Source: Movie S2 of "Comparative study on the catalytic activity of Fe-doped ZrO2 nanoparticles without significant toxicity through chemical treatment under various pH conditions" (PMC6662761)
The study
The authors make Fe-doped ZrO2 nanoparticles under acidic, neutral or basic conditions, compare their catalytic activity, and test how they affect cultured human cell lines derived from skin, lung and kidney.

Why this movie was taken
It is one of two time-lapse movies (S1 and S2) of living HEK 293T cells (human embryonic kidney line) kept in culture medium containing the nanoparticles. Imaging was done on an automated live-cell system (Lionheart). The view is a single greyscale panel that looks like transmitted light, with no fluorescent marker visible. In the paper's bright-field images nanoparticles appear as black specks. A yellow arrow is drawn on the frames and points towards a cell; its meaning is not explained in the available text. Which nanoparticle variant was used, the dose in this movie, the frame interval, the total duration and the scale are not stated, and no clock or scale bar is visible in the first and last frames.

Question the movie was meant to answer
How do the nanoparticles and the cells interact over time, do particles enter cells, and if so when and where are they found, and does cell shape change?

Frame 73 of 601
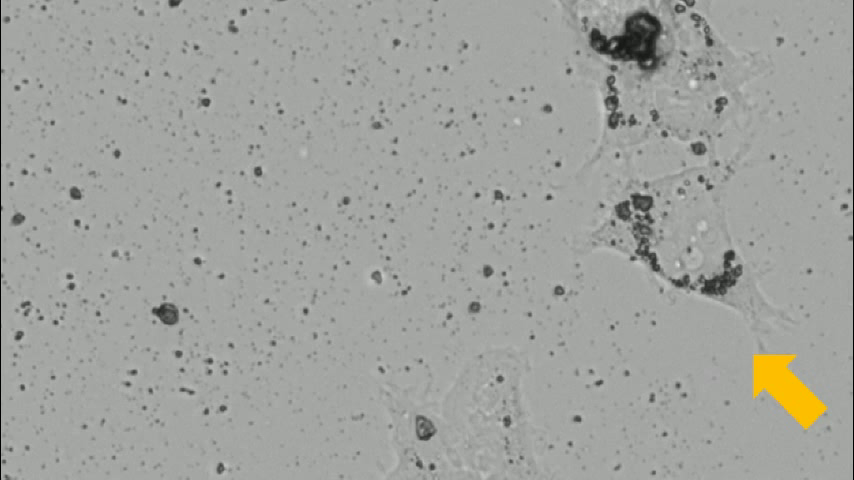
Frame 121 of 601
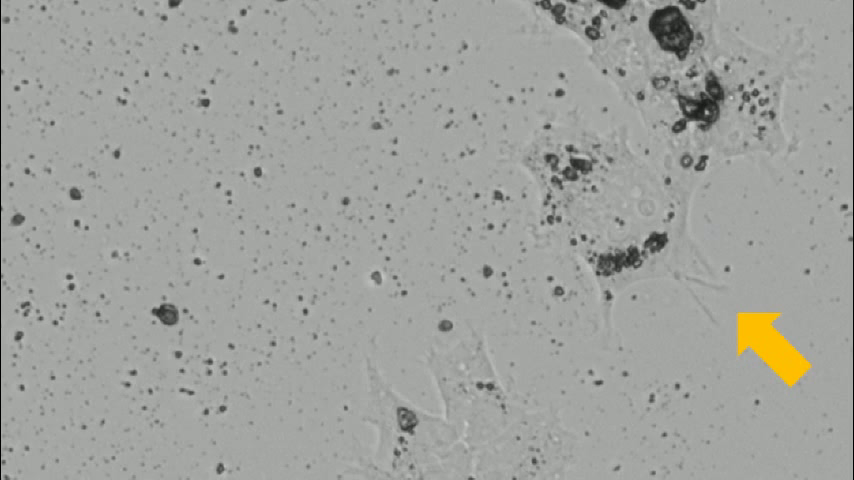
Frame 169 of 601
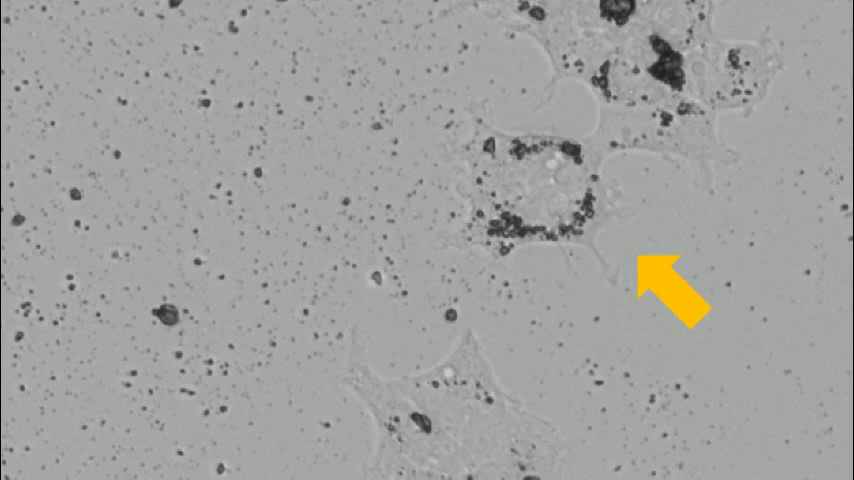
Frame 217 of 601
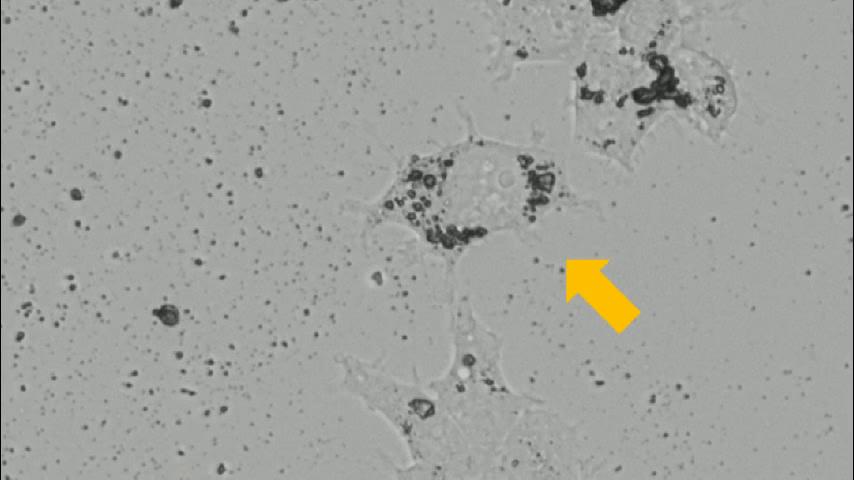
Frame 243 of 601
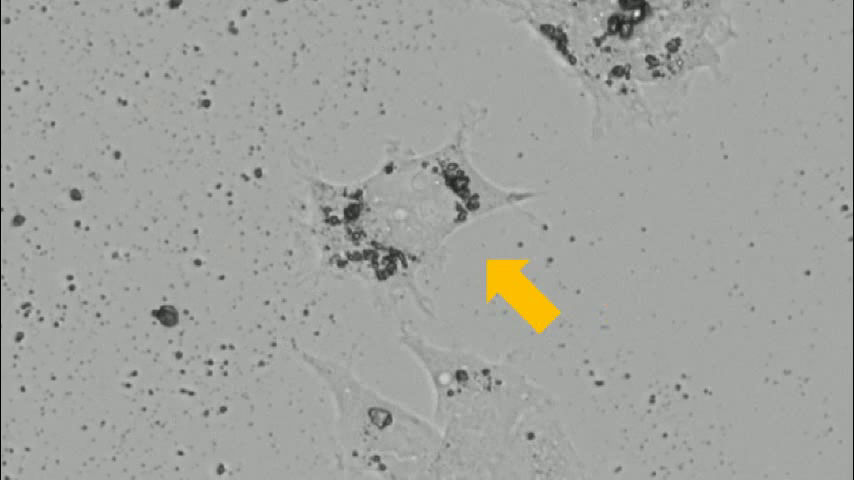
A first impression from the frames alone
One settled aggregate can be followed from open dish into a lower cell, apparently pulled in stepwise by a process. The notes mention pieces of this sequence, but together they are the closest the movie comes to an uptake event. The aggregate keeps its place up to frame 73. At 121 it has shifted as the lower cell sends out pointed processes. At 169 it lies near the process tip. At 217 it sits within the tall process, nearer the cell body, and at 243, 291 and 339 a similar body lies progressively deeper. At 387 an aggregate of similar look is carried in the rounded cell. Nearby specks stay fixed, so stage drift does not explain it. Inference: a protrusion caught the aggregate and retrograde actin flow or process retraction brought it inward, with later engulfment possible. This partly changes the summary's statement that uptake was never caught: capture and inward transport are probably recorded, although membrane closure is not.

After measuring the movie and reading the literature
A particle clump ends up within a cell's outline
In a slideshow of widely spaced still images, one clump of nanoparticles on the dish shifts beside a kidney cell and later a matching clump lies within that cell's outline, but the images show neither the moment of contact nor whether the clump is inside the cell or stuck to its surface.

What cannot be tested comes first. Nothing in this movie marks a membrane, actin or depth, and no still shows the cell touching the clump before it lies in the process. Engulfment and pulling by actin flow are therefore untested.

The file has 601 frames but only 13 stills, joined by half-and-half dissolves. One clump of nanoparticles was followed beside one cell. Drift is at most about 3 px and uniform, and static specks mostly match to under 1 px. The clump is fixed between the first two stills (0.2 px), then jumps 34 px, returns 12 px, and next appears 48 px away within a tall process of the lower cell.

Is it the same clump? At the fourth still it is the only free clump of its size near that process; it vanishes as a compact matching body appears. Against this, its darkness rises by about 40%, and the cell already held a cluster of similar area one still earlier. I put identity across that gap at about 0.75.

Did the cell move it? Just below the clump 1 of 5 specks stayed between the second and third stills; above it 10 of 12 stayed (p = 0.028 in a check, boundary chosen afterwards). This suggests that a cell edge came up and withdrew between pictures. It is suggestive, not seen.

The stepwise inward transport is mostly not there. Relative to a vacuole in the same cell the clump goes from 58 px to about 13 px in one interval and then remains near 16 px. Later shifts largely follow the cell. In the rounded cell the body lies at the margin.

The complete sequence was found in 0 of 3 other movies, two of which have little settled material. In Movie S3 one clump shifted 25 px and 23 px as a cell passed, while two neighbours stayed. A similar clump was later 26 px away with the nearest cell about 40 px off, and moved once more, ending on the dish. So clumps can move without visible contact and without being kept, which weakens both the contact and the uptake inference. Of 330 static specks in that movie 57 were lost, mostly where cells had been.

The source paper cites this movie for internalization but describes no such event in the passages read, and figures 1-4 and 9 do not show it. Motile cells collecting settled TiO2 aggregates or beads is known. This is one modest example of a known behaviour.

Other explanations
1. Different objects: the dish clump left or went to the arrowed cell, and the in-process body is a regrouping of bodies the cell already held. For: in-cell groups of similar area exist (150 px at S3, 149 px at S5), a second free clump (485,271) vanished at S3-S4 as the arrowed cell arrived, and the S4-S5 gap is unsampled. Against: the S4 in-cell bodies are small and separate (largest 95 px at the looser threshold), and small bodies are still there at S5 next to the new compact one. About 0.2.
2. Drift, focus or dissolve artefact. Against: plateau stills were used and static specks match to under 1 px. Under 0.02 for the movement; focus may explain size and ring changes.
3. Loose clump moved by flow or vibration, not by a cell. For: no visible contact, partial return, and repeated shifts of a Movie S3 clump while no cell lay on it. Against: immediate neighbours stayed fixed in both movies. About 0.2 for the S2-S3 step.
4. Carried on the surface and never engulfed. For: body at the margin in S9, no membrane marker, Movie S3 clumps left behind. About 0.5, not excluded.
5. Actin flow, process retraction, or the process growing around the clump: not separable.

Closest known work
Nearest: PMC5634699 (opened, passages): TiO2 aggregates with NIH/3T3 and A549 in time-lapse. Same: settled dark aggregates become attached to and move with motile cells, ring the nucleus, and are shared at mitosis; for A549 the authors say it is unclear whether they are inside or on the surface, and larger ones detach. Differs: TiO2, other lines, no single aggregate followed in the passages read. Left as new here: one followed clump in HEK 293T with Fe-doped zirconia, n = 1.
PMC2195451 (opened, passages): phagokinetic tracks, motile cells clear settled beads from their path. Differs: beads, migration readout.
PMC2518865 (opened, passages): HPV-16 particles carried inward on filopodia and retraction fibres of HeLa by actin retrograde flow, with inhibitor tests. Differs: 55 nm virus, seconds-scale imaging.
PMC7591791 (abstract only): carbon microparticle uptake by HeLa and HEK 293.

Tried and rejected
Continuous motion: rejected, 13 dissolved stills. Drift: rejected. Progressive deepening after S5: not supported. Growth by collecting specks: confounded by focus and merging. My first statement that no in-cell body of similar size existed was too strong: a merged group of 150 px is present at S3. My first statement that the Movie S3 clump stayed put after being dragged was incomplete: a similar clump is at about (580,208) in still 13 and (616,194) from still 14, so it moved again if it is the same one. Movie S3 stills 6 and 7 are nearly identical (difference 1.35 against 3.1-4.4), so they count as one. Following the body through division: identity uncertain. Cell-swept clearing as a control: some far-left specks are also lost (79 to 51), partly as the arrowed cell arrives there.

